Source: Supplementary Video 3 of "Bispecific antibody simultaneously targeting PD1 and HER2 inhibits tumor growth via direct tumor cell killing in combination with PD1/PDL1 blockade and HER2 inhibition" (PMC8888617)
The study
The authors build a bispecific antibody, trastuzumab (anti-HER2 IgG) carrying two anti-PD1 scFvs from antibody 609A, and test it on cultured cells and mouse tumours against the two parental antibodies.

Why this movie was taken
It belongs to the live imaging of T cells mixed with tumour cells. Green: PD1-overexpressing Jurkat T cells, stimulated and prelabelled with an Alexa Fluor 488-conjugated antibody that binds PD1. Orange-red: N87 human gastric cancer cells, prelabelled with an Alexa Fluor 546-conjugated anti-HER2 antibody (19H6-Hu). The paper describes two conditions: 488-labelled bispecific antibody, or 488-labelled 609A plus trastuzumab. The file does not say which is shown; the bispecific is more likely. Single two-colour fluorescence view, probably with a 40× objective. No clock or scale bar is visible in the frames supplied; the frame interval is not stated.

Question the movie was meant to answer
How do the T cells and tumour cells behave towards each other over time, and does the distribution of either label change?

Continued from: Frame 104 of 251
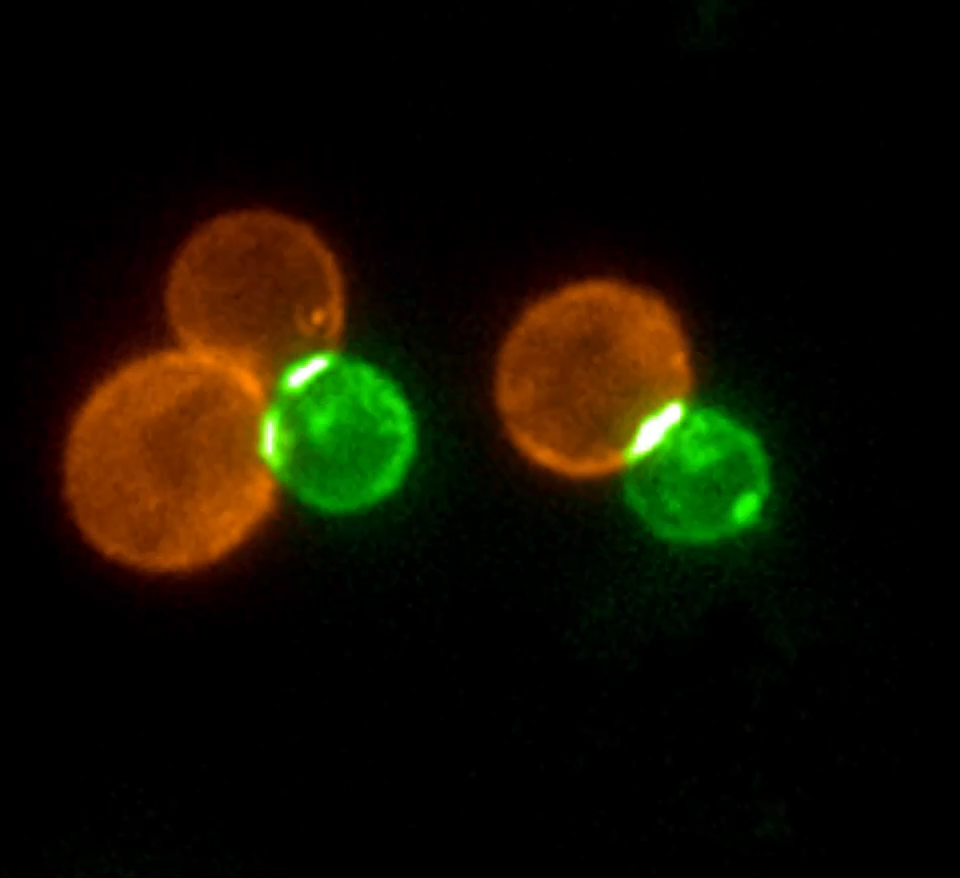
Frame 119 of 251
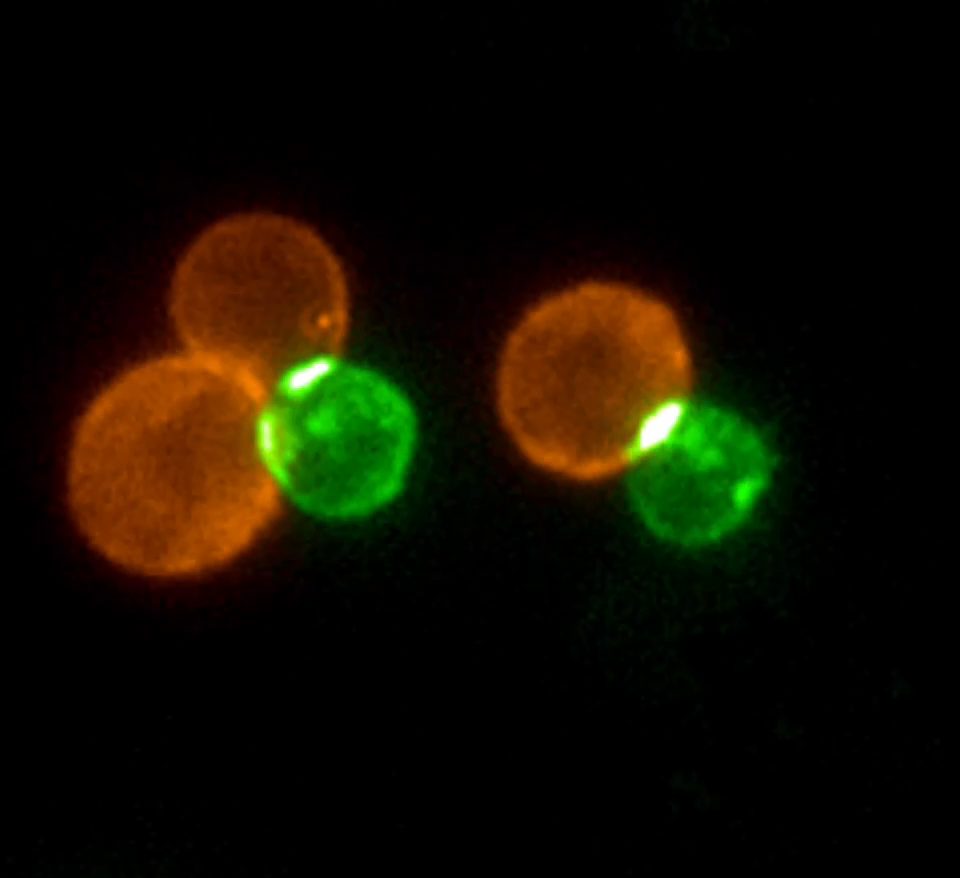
The junctions are now remodelling rather than simply growing. The cells held still for most of the interval, one repeated image, and then all three contacts changed together. Between the second T cell and the larger N87 cell, the straight, intense PD1 band became a dimmer, longer curve, with HER2 signal overlapping the T cell's edge. The T cell has probably spread over its neighbour, so the contact is tilted and its receptors are seen partly face-on, although loss of links or a small focus shift could also dim it. My frame 104 view of steady strengthening therefore needs tempering.

The band against the dimmer N87 cell is slightly thicker, and the first junction has become shorter and thicker again, as if trapped PD1 were consolidating or that disc were tilting too. Behind the first junction, the T cell's rear PD1 patch has become irregular and stretched along the rim, and the second T cell's outline is slightly angular, so both cells probably still have active cortices while attached.

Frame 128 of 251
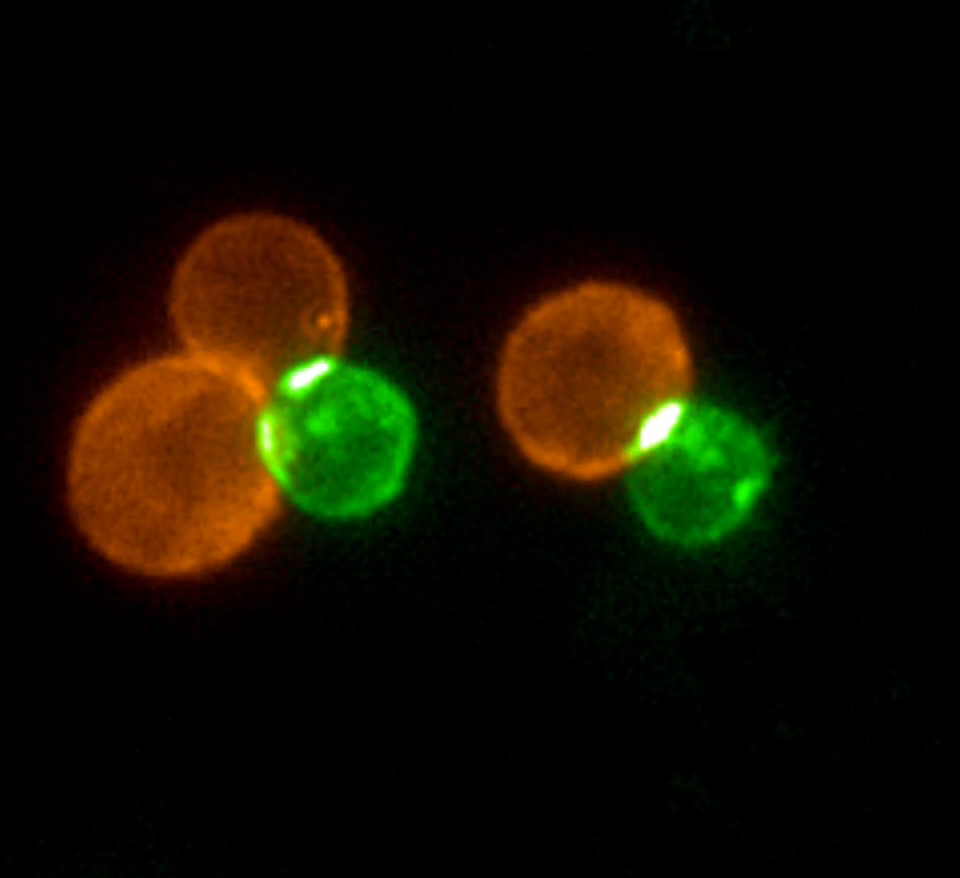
The cells did not visibly change over this interval. All three PD1-rich contacts keep their shape, and the T cells' PD1 patches and the HER2 spot in the dimmest N87 cell are motionless, so one captured image is being held again. This does not show that the junctions have stabilised or that receptor trapping has stopped.

It does qualify my frame 119 note: the three contacts seemed to change together probably because a new image replaced a held one, so they may have remodelled separately in the unseen time between captures.

Within this one state, HER2 still outlines the N87 cells away from the T cells and is not raised beside the junctions, while PD1 on the free side of both T cells is clearly lower than at the start. The change in distribution is therefore mainly on the T-cell side, as expected if HER2 is in excess. PD1 label is not evident on the tumour cells' free membrane, so any antibody that moved across outside the contacts is too sparse to detect here.

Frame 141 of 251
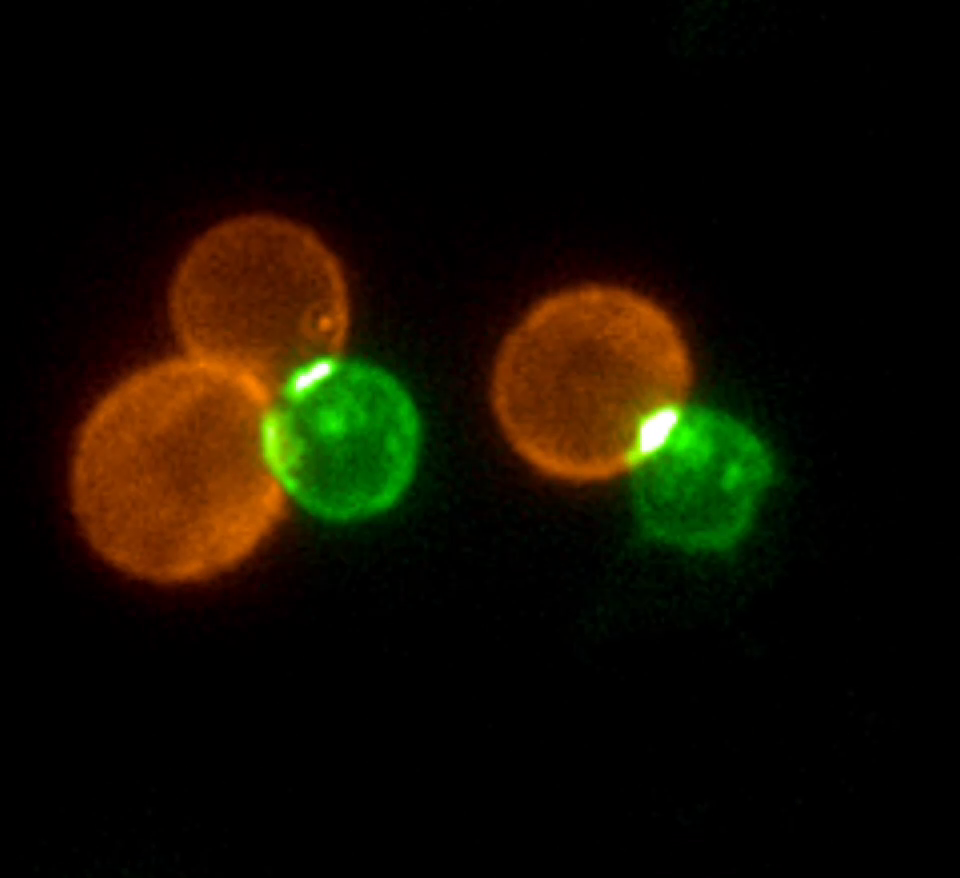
The first junction outlasts the rest of its T cell's PD1 pattern, as expected if receptors held by links across two membranes are harder to disperse than those on free membrane. The PD1-rich band is slightly shorter and keeps its saturated core, while the rear PD1 patch has shrunk to a fainter spot inside the rim and the lower rim has dimmed and become angular. PD1 on the T cell's far side is now less than half its starting brightness. The rear cluster may have been endocytosed and started inward, which would explain its new place, but dispersal or loss of focus is possible. PD1 label beside the junction has become more compact; it could be arriving receptor or endosomes, but no movement from the rear was followed.

The second T cell keeps its bright band against the dimmer N87 cell, but its contact with the larger one has lost almost all of its saturated core, leaving a fainter zone where PD1 overlaps the tumour rim. Further tilting or fewer links could explain this, so that junction looks less secure. All this changed in one step, then one image was held.

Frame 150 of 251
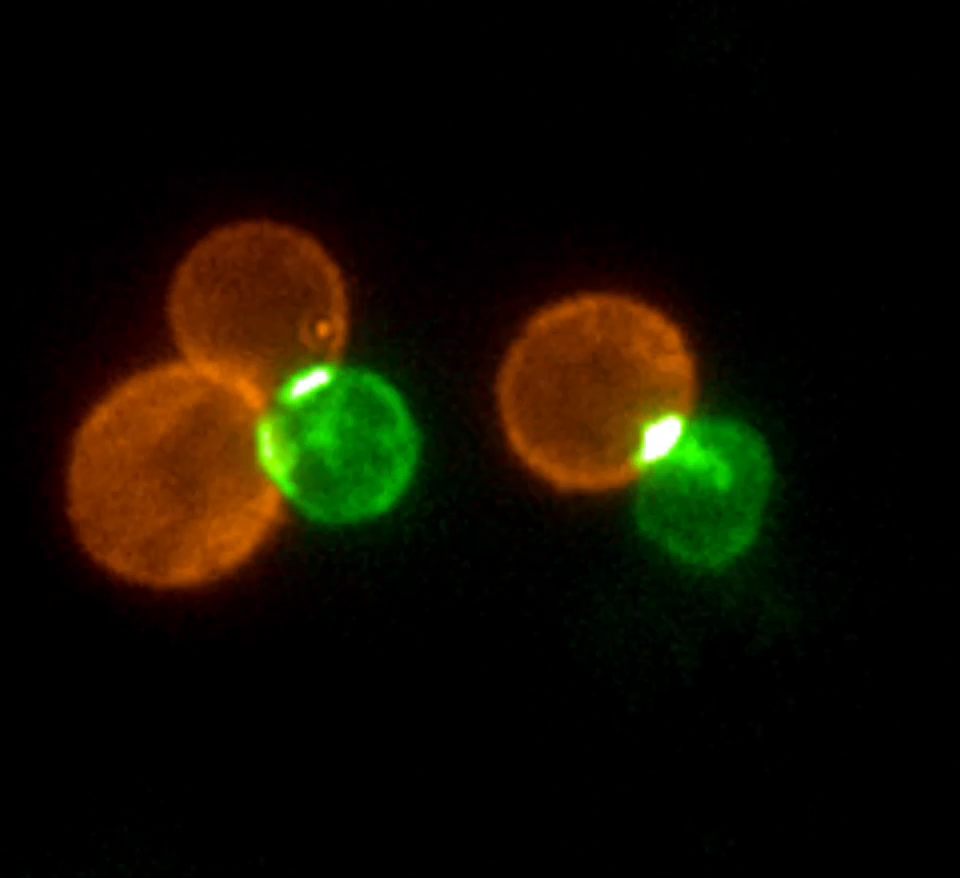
The first junction holds while its T cell reorganises around it again, so the attachment does not depend on one cell shape or PD1 pattern. The cell's angular rim has smoothed into an oval that extends away from the lone N87 cell, probably as cortical tension relaxed, yet the saturated PD1-rich band is still compact and slightly thicker. The separate rear PD1 spot is gone, and the patch behind the junction now reaches deeper into the cell as a streak. The spot had already left the rim at frame 141, so the streak's deep end may be the same PD1 compartment brought nearer the contact. PD1-containing endosomes may be gathering on that side, as organelles do at T-cell synapses, but a membrane fold or focus change could look similar, and no transport was followed.

The second T cell keeps both partners, while its central PD1 patch has become more diffuse. Its contact with the larger N87 cell has regained a small saturated PD1 core, so my frame 141 suggestion that this junction was failing is not supported. Again, this was a single step after a held image.

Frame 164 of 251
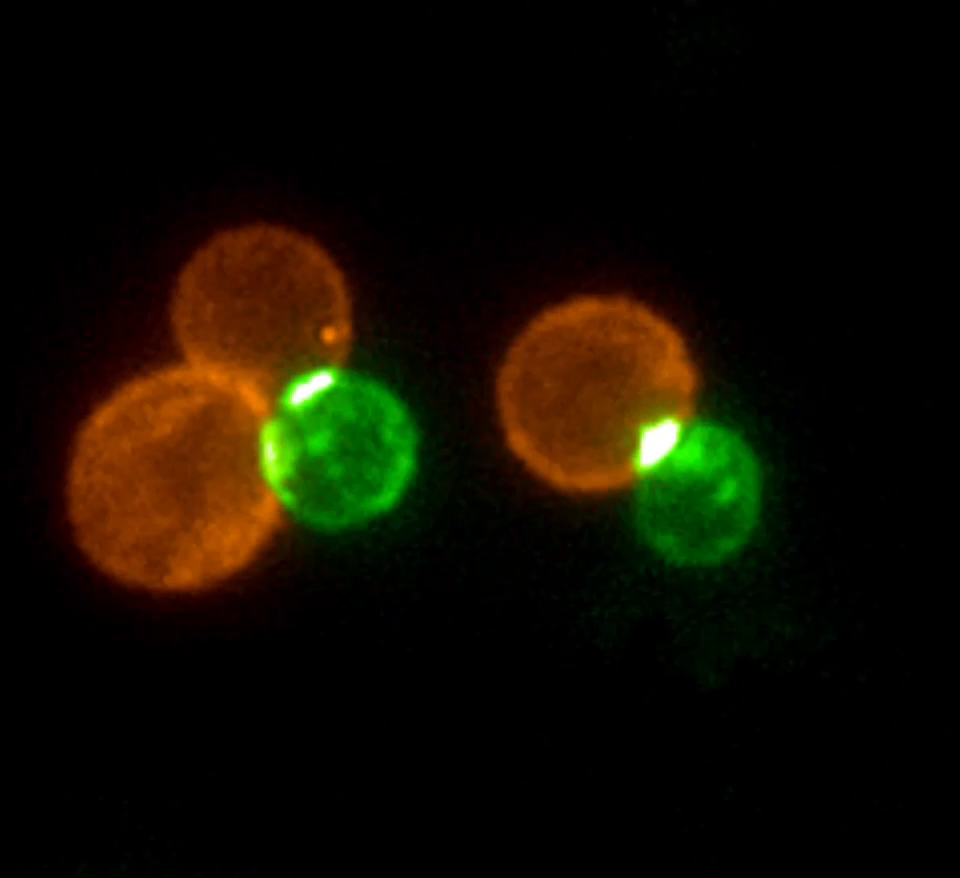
Both T cells keep their tumour-cell partners while PD1 inside or over their cell bodies redistributes, so the contacts remain the more durable structures. At the first junction, the saturated PD1-rich band is about the same size, but its T cell has drawn in its far side and become nearly round. The PD1 streak has split into a diffuse patch near the contact and a small, distinct spot deeper in the cell. A discrete spot favours an endosome over a single membrane fold, but its separation from the junction weakens my frame 150 idea of endosomes gathering there.

In the second T cell, the central PD1 label has resolved into smaller spots, while both contacts persist, the one with the larger N87 cell still narrow and only partly saturated with PD1 label. Some of this sharpening may be a focus change, because the HER2 spot in the dimmest N87 cell has also lost most of its surrounding ring. All this appeared in one step after a held image, so no vesicle movement was followed.

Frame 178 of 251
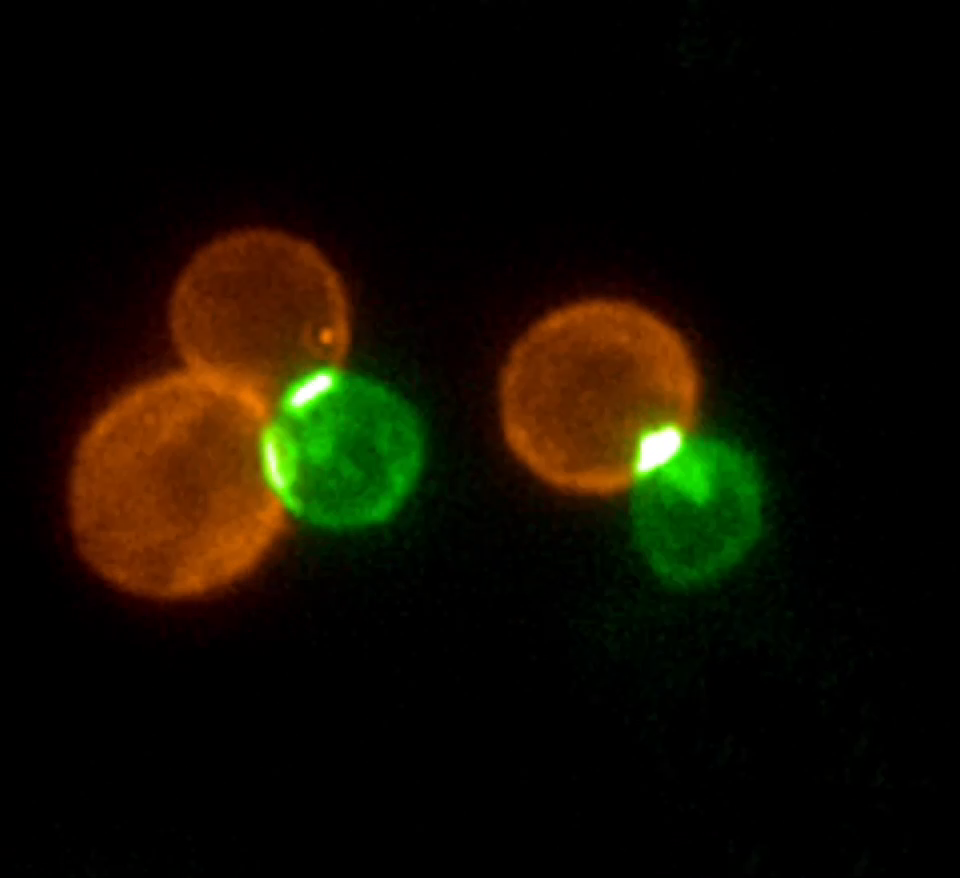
Both T cells now hold their labelled PD1 closer to their tumour contacts. In the first T cell, the separate deep spot has gone and PD1 forms a single wedge directly behind the saturated PD1-rich band, while the rest of the cell is smoother and has lengthened away from the lone N87 cell. This partly revives the idea I weakened at frame 164, that PD1-containing endosomes collect on the contact side. A membrane fold, or spots leaving focus, remains possible; the ring around the HER2 spot in the dimmest N87 cell has partly returned, so focus has probably shifted.

The second T cell's contact with the larger N87 cell has become a brighter, more continuous curved PD1 band, with a saturated core more than twice as long, while its free rim has dimmed. Receptor trapping may have resumed there, drawing on the free pool, or the contact may have turned edge-on. Its band against the dimmer N87 cell is unchanged, so both partners are kept. Again, a single step followed a held image.

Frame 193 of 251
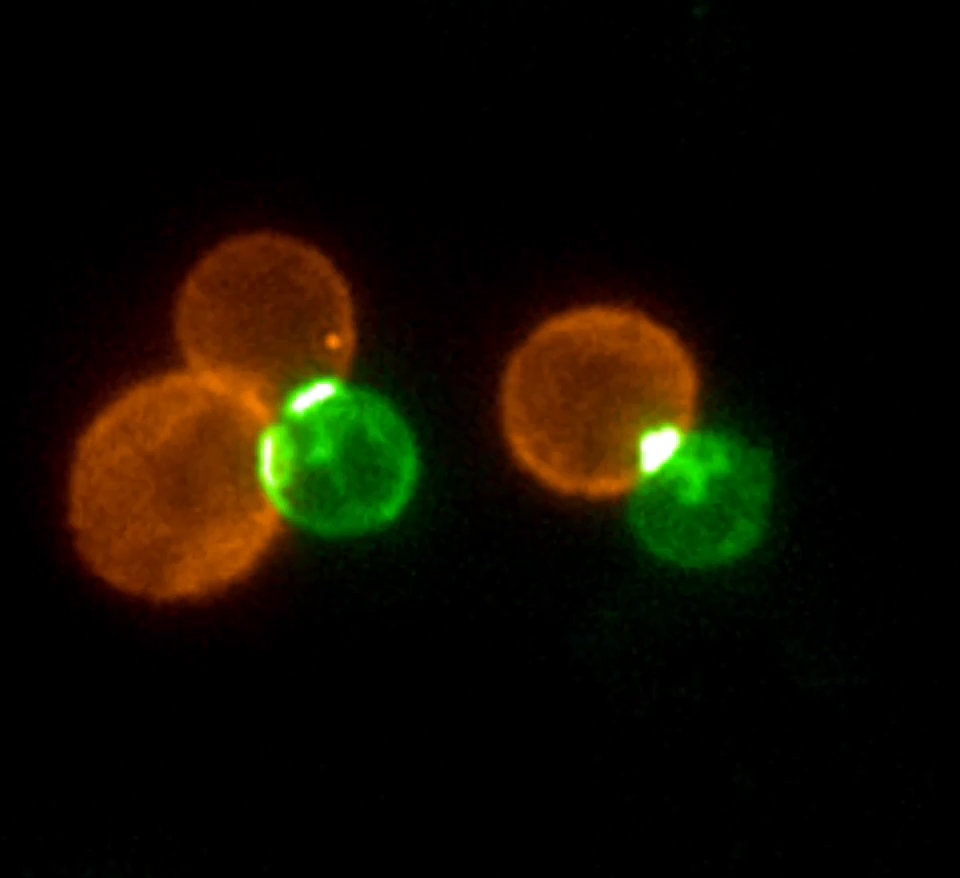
Both T cells keep their tumour partners while their bodies reorganise again, so the junctions still act as fixed anchors. The first T cell has shortened along its axis away from the lone N87 cell and broadened sideways, with a slightly angular far edge, which suggests an active cortex. Its saturated PD1-rich band stays in place, slightly more compact. The PD1 wedge behind it has become a lumpy, branched patch, which fits a cluster of endosomes better than one smooth membrane fold.

In the second T cell, PD1 gathers in an irregular patch on the side facing both contacts, beside a darker area that is probably nucleus. Its PD1 band along the larger N87 cell is straighter and about as long, so PD1 stays concentrated there.

The second T cell's free rim looks crisper but is barely brighter than at frame 178 and well below its level at frame 164, so the loss of free PD1 has persisted. The HER2 spot has lost its ring, so focus probably explains some of this sharpening. The change again came in one step after a held image.

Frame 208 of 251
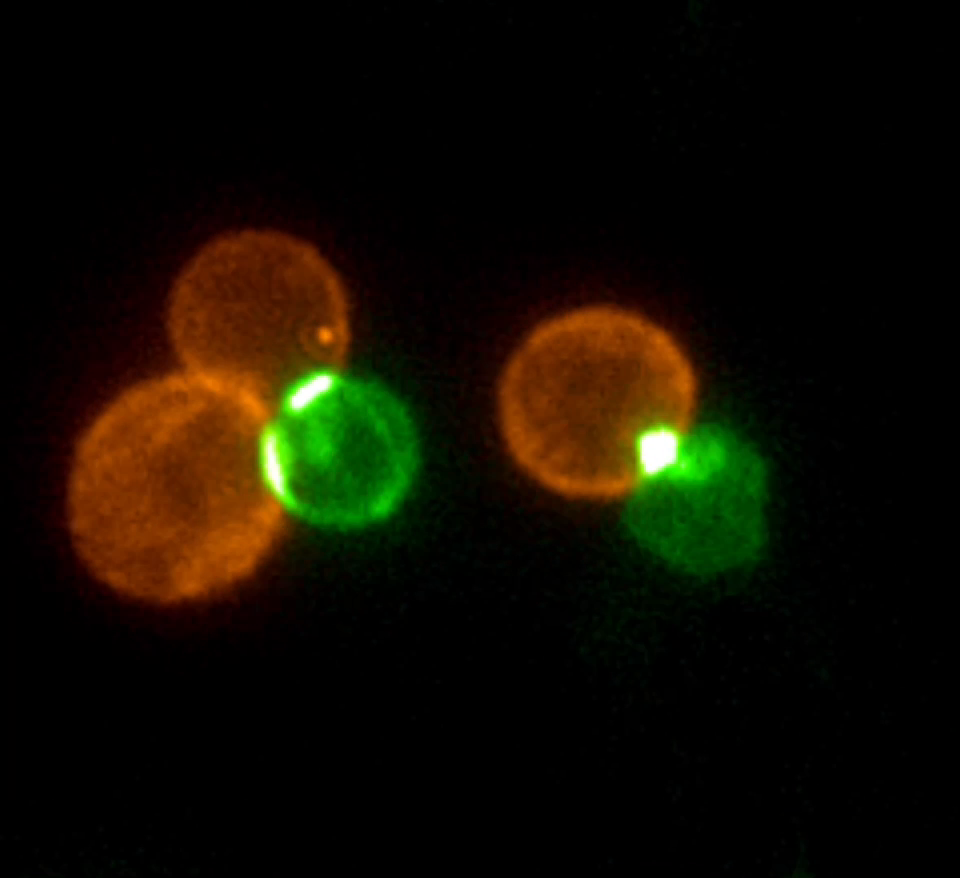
The T cells keep all three tumour contacts, while PD1 elsewhere in them shifts again. On the second T cell, the contact with the larger N87 cell has lost its broad PD1 fringe and become a longer curved band whose saturated PD1 core covers nearly twice the area it did before. Either more receptors are trapped there or the contact is now seen more edge-on. The cell's internal PD1 patch has blurred, and the band against the dimmer N87 cell is little changed.

At the first junction, the saturated band is still more compact, now almost as thick as it is long. The branched PD1 patch has become a rounder cluster beside it, and the T cell has lengthened away from its partner, so its cortex is probably still active.

The ring around the HER2 spot has returned, as at frame 178, when internal PD1 also looked smoother. Focus may therefore explain much of the change I attributed to endosomes. It is a poorer explanation for the contact, because the core is about twice as large as at frame 178 under similar focus. A single step again followed a held image.

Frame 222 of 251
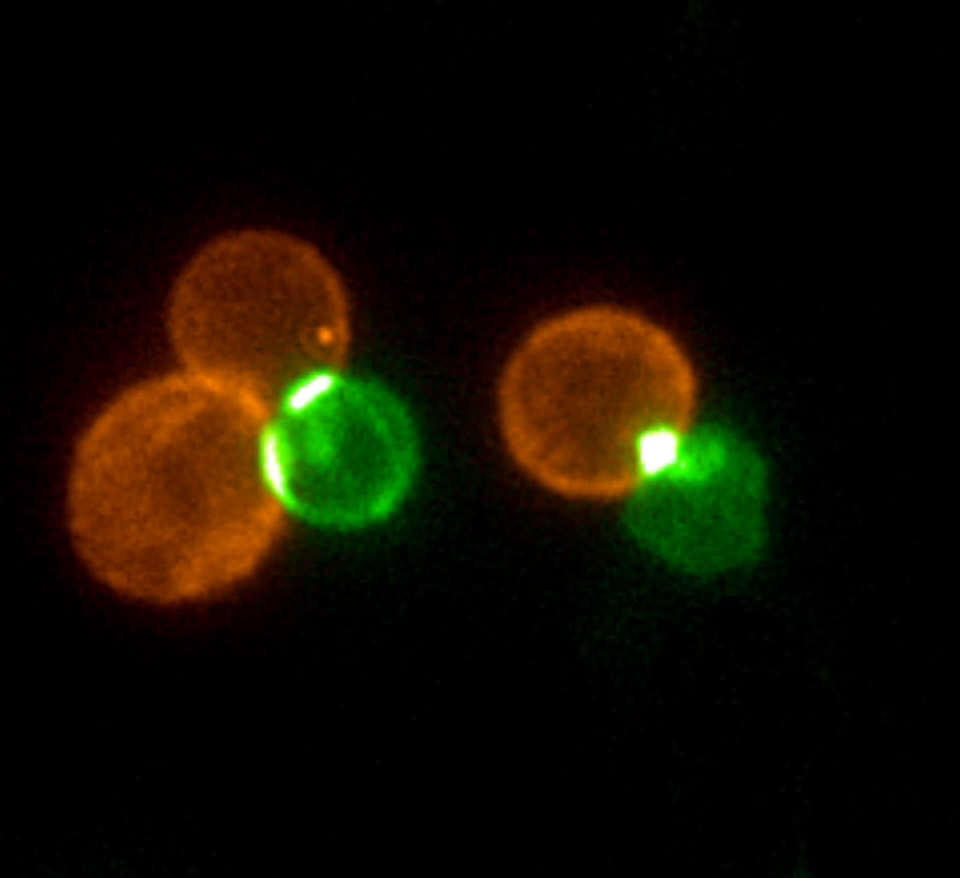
The cells did not visibly change over this interval. All three PD1-rich contacts, the internal PD1 patches and the HER2 spot in the dimmest N87 cell are motionless, so one captured image is being held again, and this does not show that the junctions have stabilised.

Within this one state, the two T cells differ. The first has almost no distinct PD1 rim left, only a faint, even haze beyond its saturated junction and the neighbouring cluster, whereas the second keeps a clear rim despite holding two contacts. Loss of rim contrast alone could be focus, but PD1 on the first cell's far side has fallen gradually to about a third of its starting brightness, and on the second to about three-fifths. Both were imaged together, and an unattached T cell in a companion movie lost only about a tenth to a sixth, so bleaching is unlikely to explain most of it. Free PD1 has probably been depleted by trapping at the junctions, by endocytosis, or both. The lone N87 cell still has HER2 around its free rim, so any depletion is much less obvious on the tumour side.

